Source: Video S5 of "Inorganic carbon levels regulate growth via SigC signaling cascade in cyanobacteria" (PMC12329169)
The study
The authors work with the cyanobacterium Synechocystis sp. PCC 6803 and ask how growth is adjusted to the CO2 supply. They compare a control strain (GT-T), a strain lacking the small ω subunit of RNA polymerase (ΔrpoZ), and lines derived from ΔrpoZ that carry one extra mutation, in ambient air and in air with 3% CO2.

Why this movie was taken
It is one of a set following living cells of each strain under each gas condition. This one shows ΔrpoZ-S2, which lacks ω and has a G43V substitution in the protein Ssr1600, in 3% CO2. Cells were grown for one day in high CO2, diluted, and imaged in a controlled chamber at 32 °C under constant light (40 μmol photons per m2 per s). Single panel, wide-field microscope; no fluorescent marker is described. One image every 2 min for 14 h; printed clock is HH:MM. Scale bar 5 µm.

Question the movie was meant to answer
How do individual cells of this line behave over 14 h in high CO2?

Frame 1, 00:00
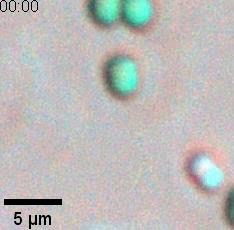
Synechocystis is a roughly spherical photosynthetic bacterium whose thylakoid membranes, packed with chlorophyll and phycobilisomes, turn light into ATP and NADPH, while Rubisco in carboxysomes fixes CO2. Normally a cell enlarges, builds an FtsZ-guided septum across its middle and splits, often turning the next division plane by about 90°. At 3% CO2 carbon supply is no longer scarce, so growth depends more on light and on how the cell sets its gene expression. This line lacks ω, a small RNA polymerase subunit; without it the core recruits the primary σ factor SigA less often (PMC4227741), and ΔrpoZ does not acclimate to high CO2 (PMC10068330). Ssr1600 resembles anti-σ-factor antagonists, so G43V may act on that regulatory layer and restore growth. The movie tests whether single cells keep enlarging and dividing.

At the start, the central cell is intact and densely pigmented, about 2.8 by 3.6 µm. Its slight elongation suggests it is growing toward division, though no furrow is visible. Two cells pressed together above it are probably recent sisters. The small, pale, two-lobed body lower down seems to lack normal pigment and may be a damaged or dead cell, although debris or a contaminant is possible. Beside it, only the flank of another pigmented cell is in view. One frame cannot show growth.

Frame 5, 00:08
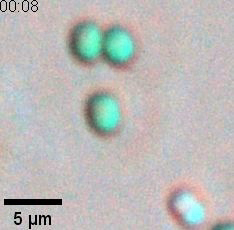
The cells show no detectable growth or division over these 8 min, which is expected: *Synechocystis* usually takes several hours to double, so a growing cell would add only about 1% to its volume, too little to resolve here. The pigmented cells and the pale body shift together, keeping their spacing, so this is stage or sample drift that slows with time. Pilus-driven twitching is unlikely anyway, because the GT-T background is nonmotile and lacks thick type IV pili (PMC10068330). The drift also carries the partly seen pigmented cell beside the pale body nearly out of view.

The drift brings the upper pair fully into view, supporting the idea that they are sisters. A deep cleft separates two similarly pigmented cells, each about 2.9 by 3.5 µm, so constriction is well advanced or complete, although they remain in contact. One is clearly longer parallel to their shared face, the other only slightly. If that is new growth, their next septa would probably form at right angles to the last one, as is common in this species. Neither they nor the single cell has a furrow yet. The pale body is unchanged.

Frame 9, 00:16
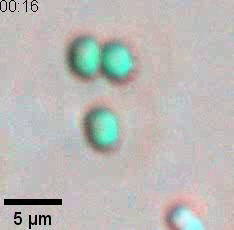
The cells still show no measurable growth or division, so these 16 min cannot yet tell us whether G43V sustains growth in high CO2. Assuming a doubling time of about 8 h, a cell would gain only about 2% in volume by now, or roughly 0.02-0.03 µm in diameter, well below what this microscope resolves.

The sisters remain in contact with the same deep cleft and orientation, and neither they nor the single cell has begun a new furrow. Pigmented cells and the pale body keep their spacing while moving together ever more slowly, which again fits settling drift rather than pilus-driven motility. The three pigmented cells stay densely coloured, so there is no sign of acute bleaching or lysis under this moderate light, though colour alone does not show that photosynthesis is active.

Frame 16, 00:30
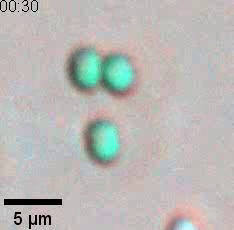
The three pigmented cells are still neither visibly growing nor dividing, and half an hour is too short to tell slow growth from arrest. At the assumed 8 h doubling time, a cell would have gained about 4% in volume by now, or roughly 0.04-0.05 µm in diameter, still below what can be resolved here. Cells could be adding wall and thylakoid membrane, or pausing after dilution and transfer to the chamber, and they would look the same.

The sisters keep the same cleft and contact, probably held by residual envelope or surface material. The single cell stays elongated without a furrow, so any septum assembly is not yet constricting it. All cells remain densely pigmented. They move together another 1 µm or so with unchanged spacing, at about half the earlier speed, so this is still settling drift rather than twitching. It has carried most of the pale body out of view, leaving its identity unresolved.

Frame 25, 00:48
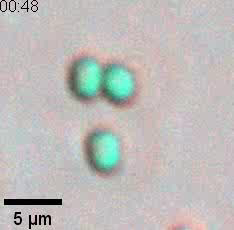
The cells are just beginning to show measurable growth in high CO2. The oval sister has become about 0.15 µm longer since 00:10 with almost no change in width, and the rounder sister and the single cell about 0.1 µm longer. That is close to what an 8 h doubling predicts: about 7% in volume by 48 min, or up to 0.2 µm if the cell adds it mostly along one axis before dividing. The change is small and rests on averaging successive images, so it needs to persist. If real, new envelope is already being inserted along the cell's long axis soon after dilution and transfer to the chamber. Cell length is the measure to watch next.

There is no new furrow and the sisters have not separated. One is clearly oval along the shared face, while the other looks rounder. The rounder one may be at an earlier stage, or its long axis may be tilted toward the viewer. Pigmentation stays dense, and the cells keep their spacing as they drift together, so none is visibly twitching.

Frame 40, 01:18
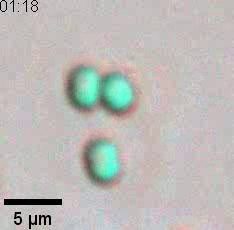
The single cell may be starting to constrict. The flank away from its shaded side, smoothly convex at 00:48, has looked slightly flattened or indented near mid-length since about 01:08. In *Synechocystis*, an FtsZ-guided septum pulls the envelope inward across the long axis, so a shallow waist here would fit early division of this already elongated cell. The evidence is still weak: the dent is close to the resolution limit, is not clear on the shaded opposite flank, and a small change in focus or tilt could mimic it. A true furrow should deepen and appear on both sides.

Growth is now clearer. The single cell has lengthened by about 0.15 µm over these 30 min and about 0.25 µm since 00:10, with no change in width, so focus blur cannot explain it. This is what an 8 h doubling put into length alone would give. The oval sister has lengthened at a similar rate and the rounder one about half as fast; they stay in contact, with no new furrow. All three cells remain densely pigmented and are elongating in high CO2.

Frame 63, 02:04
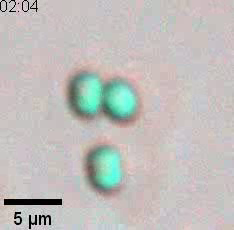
The single cell is now more convincingly beginning to divide. The dent at mid-length was faint through about 01:48, but by 01:56 it is a clearer notch, and it is still there at 02:04. It stays in the same place on the flank, as expected if an FtsZ-guided ring is drawing the membranes inward while new septal peptidoglycan is laid down behind it. The opposite, shaded flank still shows no matching notch. Shading may hide it, or ingrowth may be uneven around the circumference, so constriction is probable rather than proven. If it is real, the cell has moved on in its cycle in high CO2 despite lacking ω.

All three cells keep growing meanwhile, each about 0.1-0.15 µm longer than at 01:18 and with a slight gain in width. The rounder sister is among them, so its growing ovalness is real elongation rather than tilt alone, only slower than its sister's. The single cell therefore elongates and constricts at the same time. The sisters remain in contact without new furrows, and all three cells keep their dense pigment.

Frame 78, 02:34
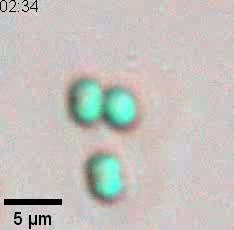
The single cell is still dividing. The notch at its mid-length has held its position for over an hour and now looks a little deeper, with a rounded lobe on either side. Because the visible body is mostly pigmented thylakoid, the waist suggests that the membranes are being drawn in and split between the future daughters along with the envelope. The shaded flank looks straighter at most, without a clear matching notch, so ingrowth could be uneven or half hidden. The cell has also lengthened from about 4.1 to 4.25 µm in these 30 min, so it goes on elongating while it constricts. The slow deepening fits septal wall being built gradually, not a quick pinch.

The oval sister lengthens at the same pace, to about 4.2 µm with straighter sides, a possible prelude to its own division. The rounder sister gains about 0.1 µm, continuing the slower elongation it has shown from the start. Dense pigment in all three gives no sign of stress.

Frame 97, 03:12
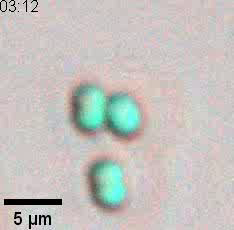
All three cells are growing by elongation, the rounder sister included. It gains about 0.13 µm in length since 02:34, its long axis slightly oblique to the shared face, and is now about half a micrometre longer than at 00:10. It has become oval gradually over the whole movie rather than in one step, which supports real insertion of new envelope and pigmented membrane over a passing tilt. It lengthens at roughly 0.15 µm per hour against about 0.25 µm per hour for its sister, so it may be behind in the cycle, or part of its long axis may point toward the viewer.

The oval sister is straight-sided and about 0.2 µm longer, without a reliable furrow. The single cell also gains about 0.25 µm and keeps its mid-length notch, which is slowly sharpening, so septation is slow or partly hidden and the daughters are still joined. Its shaded flank still lacks a clear matching notch. All three cells stay densely pigmented. Growth in high CO2 is now well supported, but no division has been completed in this movie.

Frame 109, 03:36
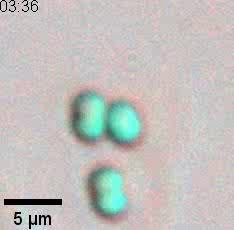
The single cell is constricting further, and septation is now the best explanation for its waist. The notch deepens modestly but consistently over these 24 min, leaving two distinct rounded lobes. On the shaded flank the pigmented body also seems to narrow slightly at the same level, a first hint of ingrowth from both sides, though the outer edge there still looks nearly straight. The FtsZ ring and the enzymes building septal wall are probably narrowing the bridge step by step. Pigment is still continuous across it, so the daughters have not separated.

The oval sister is about 0.15 µm longer at similar width, which fits its steady elongation since the start rather than general swelling. Its outer flank is darker at mid-length, possibly a shallow first indentation, but this is too variable to call a furrow. The single cell gains about as much, while the rounder sister keeps its oblique oval shape and adds only about 0.05 µm. The three cells therefore appear to be at different cell-cycle stages.

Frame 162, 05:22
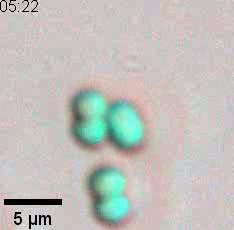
The cells are growing and dividing in high CO2: since 03:36 the single cell is about 0.7 µm longer, the oval sister about 0.6 µm and the rounder sister about 0.45 µm, each with a small gain in width. Their projected area has risen by about 18% in 106 min, equivalent to a doubling in roughly 7-8 h, so the assumed 8 h is realistic for these cells, though area is only a proxy for volume.

The single cell's waist becomes visible on both flanks from about 04:28-04:46 and deepens through 05:22. This confirms septation and suggests the earlier one-sided notch was partly shading or uneven ingrowth. Pigment still bridges the lobes, so separation is not shown.

The oval sister has also entered division. Its outer flank indents from about 03:54-04:12, and by 05:22 two rounded lobes meet at a clear waist, so the dark patch at 03:36 was probably an early furrow. Its new plane lies nearly at right angles to the shared face, supporting the alternating planes predicted earlier, probably through repositioning of the FtsZ ring. The other sister elongates obliquely without a furrow, so these presumed sisters are not synchronized.

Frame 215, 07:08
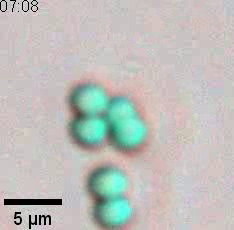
All three starting cells are now dividing, so this line's growth in high CO2 is carrying through the cell cycle. The last undivided cell, the rounder sister, begins to furrow on its outer flank at about 05:58. By 07:08 it has a waist and two lobes of unequal apparent size, though tilt or overlap with its neighbours could exaggerate the difference. Its plane also runs roughly across the shared face, so both sisters are dividing at a steep angle to their presumed last division and form a group of four lobes.

The oval sister and the single cell are further along. A dark gap now largely separates the pigmented bodies of their daughters, so thylakoids are probably nearly or fully partitioned by the closing septum, but sealing of the membranes cannot be resolved. Each of the three is about 0.5 µm longer, partly from growth and partly from lobes rounding up as the septum forms. The oval sister has caught up with the single cell despite furrowing later, so constriction speed seems to vary. Pigment remains dense.

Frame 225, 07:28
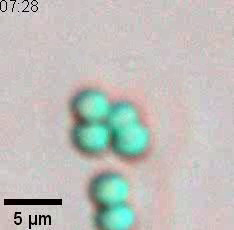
The rounder sister keeps constricting, while the two divisions that are further along hold nearly steady. Its outer notch sharpens modestly between about 07:18 and 07:28, and its lobes look more distinct, with centres perhaps 0.1-0.2 µm further apart. This fits continued inward growth of septal wall behind an FtsZ ring, but the change is close to measurement error. Pigment still runs across the waist, so thylakoids have not visibly been partitioned there. The lobe toward the top of the group still looks smaller, which could mean an off-centre septum, though tilt or overlap remains possible.

The daughters of the oval sister and of the single cell keep their dark gaps and spacing. Their septa may be closing or already sealed while shared outer envelope holds them together; this view cannot tell which. At an 8 h doubling time, 20 min adds only about 3% in volume, so the lack of measurable enlargement is no sign of arrest. Shared drift is now cutting off the single cell's lower daughter, making its length unreliable.

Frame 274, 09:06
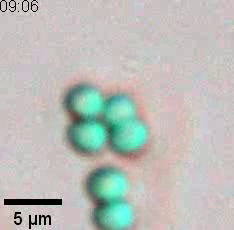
The three divisions are finishing while the daughters have begun to enlarge, so growth in high CO2 continues beyond one round of division. The oval sister's daughters move apart gradually, their centres about 0.15-0.2 µm further apart, and their axis tilts slightly as the upper one shifts outward. The dark gap between them remains. Each has itself grown taller by about 0.1-0.2 µm, so daughters still stuck together are probably being spaced apart simply by their own enlargement.

The single cell's upper daughter is now wider than it is tall, about 0.3 µm broader parallel to its new septum and 0.2 µm taller since 07:28. The oval sister's lower daughter looks similar. If this shape holds, the longer axis lies at right angles to the division just made, which would favour another turn of the plane. No new furrow is visible.

The rounder sister constricts more slowly: its notch sharpens and its lobes look slightly further apart, but pigment still appears continuous between them. Its upper lobe stays smaller, and the lobes may partly overlap in depth, so an off-centre septum remains unproven.

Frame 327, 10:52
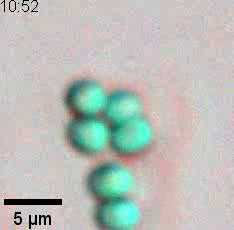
The daughters keep growing, so this line goes on adding mass in high CO2 after its first divisions. The single cell's two daughters broaden parallel to their new septum, the upper by about 0.35 µm and the lower by about 0.5 µm. The upper one also grows about 0.3 µm taller, roughly 9% in each direction, so new envelope and thylakoid are being added in both directions rather than mainly at right angles to the last division. It is still wider than tall, which would favour an FtsZ ring across that longer axis, but the next plane is not decided by what is visible. Together the two gains are about what an 8 h doubling would add in 106 min. No new furrow is visible.

The oval sister's daughters grow as well, each about 0.35 µm taller, and both stay fairly round. The siblings therefore grow at similar rates.

The rounder sister's lobes also enlarge, the lower one obliquely. The notch between them sharpens, but pigment still looks continuous or overlapping there, so complete septation is unproven. The smaller upper lobe is growing too, so it is not an inert fragment.

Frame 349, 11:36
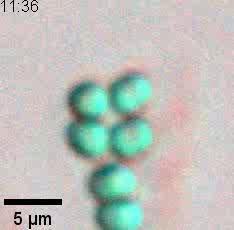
The rounder sister's daughters come apart as two distinct cells, completing a division that was hard to read, and they do it in two steps. Between about 11:06 and 11:12 the upper daughter swings out of its overlap with the lower one and a dark gap opens, leaving their centres about 2.7 µm apart. They creep to about 2.9 µm by 11:28. Then, between 11:28 and 11:32, the upper daughter moves outward and the spacing reaches 3.7 µm. Growth cannot move a cell that far in minutes. The lower daughter shifts about 0.2 µm the opposite way at the same moment, as in a recoil. Septation was probably already finished or nearly so, and a remaining envelope link or adhesion gave way, releasing strain built up as the crowded cells enlarged. Pilus-driven movement is unlikely, since the GT-T background is nonmotile (PMC10068330).

The upper daughter now shows as an oblique oval about as large as its sibling, so its earlier small size, and probably the pigment "continuity", came from tilt and overlap rather than an off-centre septum. Both are elongated across the old division axis, consistent with a turned plane, and a shallow dent appears on the upper one's outer flank.

The oval sister's daughters also edge apart, by about 0.15 µm at the same jump. All cells stay densely pigmented.

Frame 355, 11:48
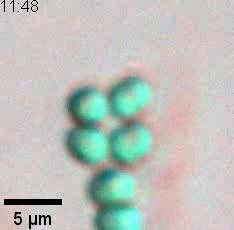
The upper daughter of the rounder sister may be starting its next division, while the other cells hold nearly steady. Its flank facing away from the oval sister's daughters carries a shallow notch near mid-length that stays in place through these 12 min. It lies across the cell's long oblique axis, where an FtsZ ring would be expected after the turn of the plane. Only one flank shows it and it is under 0.1 µm deep, so early constriction is probable at most, as with the single cell's first one-sided notch.

This daughter and its sibling stay apart, centres about 3.8-3.9 µm, without springing back or moving on, which fits a one-time release of a link or adhesion. The oval sister's daughters creep about 0.1 µm further apart. The sibling's paler middle, already present at 11:36, could be thylakoid-poor central cytoplasm, though focus could also produce it.

No cell measurably enlarges, as expected: an 8 h doubling adds under 2% in volume here. Pigment stays dense.

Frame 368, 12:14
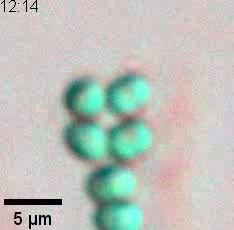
The rounder sister's upper daughter keeps its mid-length notch, but constriction has not clearly advanced, so a second round of division is possible rather than established. The notch stays shallow, under 0.1 µm, and fluctuates without a steady deepening. Its sibling's matching flank is nearly straight until about 12:12, when a slight indentation of similar depth appears. The two dents lie nearly parallel, as expected if FtsZ rings assembled at similar times across each cell's long oblique axis. Neither cell shows a clear notch on its shaded flank. Their mother visibly furrowed at about 05:58, so a new round about six hours later would be compatible with active growth in high CO2, though it would not be a doubling time.

The oval sister's upper daughter moves outward by about 0.35 µm, mostly between 11:48 and 11:54, and the gap beneath it widens. This is too fast for growth alone. Coming about 20 min after the rounder sister's daughters sprang apart, it looks like the same crowded group relaxing further as another adhesion gives way. The single cell's daughters have no furrow.

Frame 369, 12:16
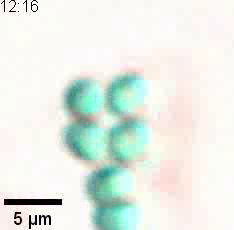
The cells show no resolvable growth, division or rearrangement in these 2 min. At an 8 h doubling time they would gain only about 0.3% in volume. All six visible cells look paler, but the empty background brightens with them, so this is a jump in illumination or exposure, not bleaching or lysis. Losing chlorophyll or phycobilisomes through regulated breakdown normally takes many hours, and each cell still has its dense, intact body in the same place.

The early furrows on the rounder sister's daughters are washed out on their brightly lit flanks. Their apparent smoothing is therefore not evidence that constriction has reversed, and the 12:14 reading is neither strengthened nor weakened. The paler middles of both cells also can't be interpreted here. If the lamp itself became brighter, photosynthesis and photoprotection could adjust within seconds to minutes, but this view would not report it.

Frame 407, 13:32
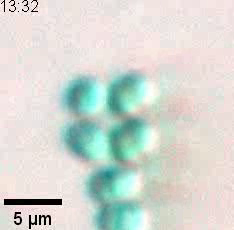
The cells' growth cannot be followed reliably through this interval, because the overexposure that began at 12:16 washes out their bright flanks and focus then softens. The single cell's upper daughter seems to regain its full width as the background darkens, reaching about 4.0 µm, no wider than before the jump, so this is recovering contrast rather than growth. About 0.3-0.4 µm would be expected from an 8 h doubling over 76 min if all of it went into width, so slower growth, growth in another direction and blurred edges all remain possible. From about 13:06 a boundary sharpens between this cell's shaded and bright halves, roughly where a turned FtsZ ring should lie, but without a notch on either flank uneven shading explains it equally well. The lower daughter is partly out of view.

The rounder sister's daughters stay oblique and elongated, and their flank notches have not clearly deepened even now that contrast has partly returned. The oval sister's daughters remain separate, without a secure furrow.

All six cells regain much of their dense appearance as the background darkens, supporting the view that the earlier paling was not pigment loss. No second-round division is complete.

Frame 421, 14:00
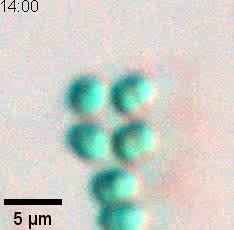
The rounder sister's daughters still look early in their second division, if they have begun it, and nothing finishes in these last 28 min. The upper one keeps a small notch on its outer flank, clearer at times from about 13:42 and still there at 14:00, which modestly favours slow septation. Its sibling's matching flank is only straight or faintly dented. Their paler middles persist, compatible with thylakoid-poor central cytoplasm.

Sharper focus or contrast makes all the cells look narrower, which isn't real shrinkage, so growth can't be judged here. The internal boundary in the single cell's upper daughter has softened without a waist, favouring shading over septation. The oval sister's daughters also lack a secure furrow.

Over 14 h, all three starting cells that stayed in view divided once, giving six densely pigmented cells, without visible lysis. This line therefore grows and divides in high CO2 without ω, though crediting G43V requires comparison with ΔrpoZ.

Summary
*Synechocystis* turns light and CO2 into new envelope, thylakoid and cytoplasm. Each cell then builds a septum, normally guided by FtsZ, and the pigmented thylakoids are shared between the daughters. Here the three cells that stayed in view elongated steadily almost from the start, at about 0.15-0.3 µm per hour over the first hours, and divided at different times. The single cell showed a weak one-sided dent from about 01:08 and a waist on both flanks by 04:28-05:22. Its neighbour, the oval sister, furrowed from about 03:54-04:12 and the rounder sister from about 05:58. By 07:08 dark gaps largely separated the first two pairs of daughters. A gap opened between the rounder sister's daughters at 11:06-11:12, and they sprang apart at 11:28-11:32. All daughters enlarged from 09:06 to 10:52. Shallow notches later hinted at a second round, but none finished by 14:00. Total projected cell area rose about 2.6-fold between 00:08 and 12:10, equivalent to doubling in roughly 8-9 h. After 12:16 overexposure prevents measurement. No pigmented cell visibly lysed or bleached.

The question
Largely answered for these cells. Individual cells of ΔrpoZ-S2 stay pigmented, elongate and divide in 3% CO2, each completing one division in 14 h (00:00, 05:22, 11:36, 14:00). The companion movies in 3% CO2 give the contrast. In ΔrpoZ, two of three cells burst, by 01:10 and by 02:38, and the third stays constricted without separating to that movie's end at 08:08. In the control GT-T, four small cells become eight by about 10 h and begin further divisions. The suppressor line thus survives and grows where its parent dies, but in these single examples divides less often than the control. In ambient air, the ΔrpoZ-S2 movie shows a pair giving only four cells in 14 h, with area less than doubling. The movies cannot say how representative so few cells are, or prove that G43V is the cause; that needs the mutation rebuilt in fresh ΔrpoZ.

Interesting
1. Division planes turn. The oval sister divided nearly at right angles to its shared face (05:22), and the daughters are longest across their parents' axes (11:36). FtsZ may be repositioned across the longest axis or away from the last septum. I am fairly confident for first divisions, less so for the next, because the single cell's upper daughter grew in height as well as width. Labelled FtsZ with three-dimensional imaging would test it.

2. Daughters separated in jumps. The rounder sister's daughters moved about 0.8 µm apart at 11:28-11:32 with a small recoil of the lower one, and the oval sister's about 0.35 µm at 11:48-11:54. Remaining envelope links or surface adhesions may have broken in sequence under crowding. The events are clear, the cause is not; pili are unlikely because the GT-T background is nonmotile (PMC10068330). Membrane and peptidoglycan dyes would test it.

3. The second round may simply be due. The three starting cells furrowed at projected areas of roughly 9-12 µm², and the daughters average about 11 µm² by 12:10, when shallow notches appear. A size threshold would explain this without any late slowdown, but confidence is low because the notches are under 0.1 µm deep and later frames are overexposed. Calibrated volume tracking over longer times would test it.

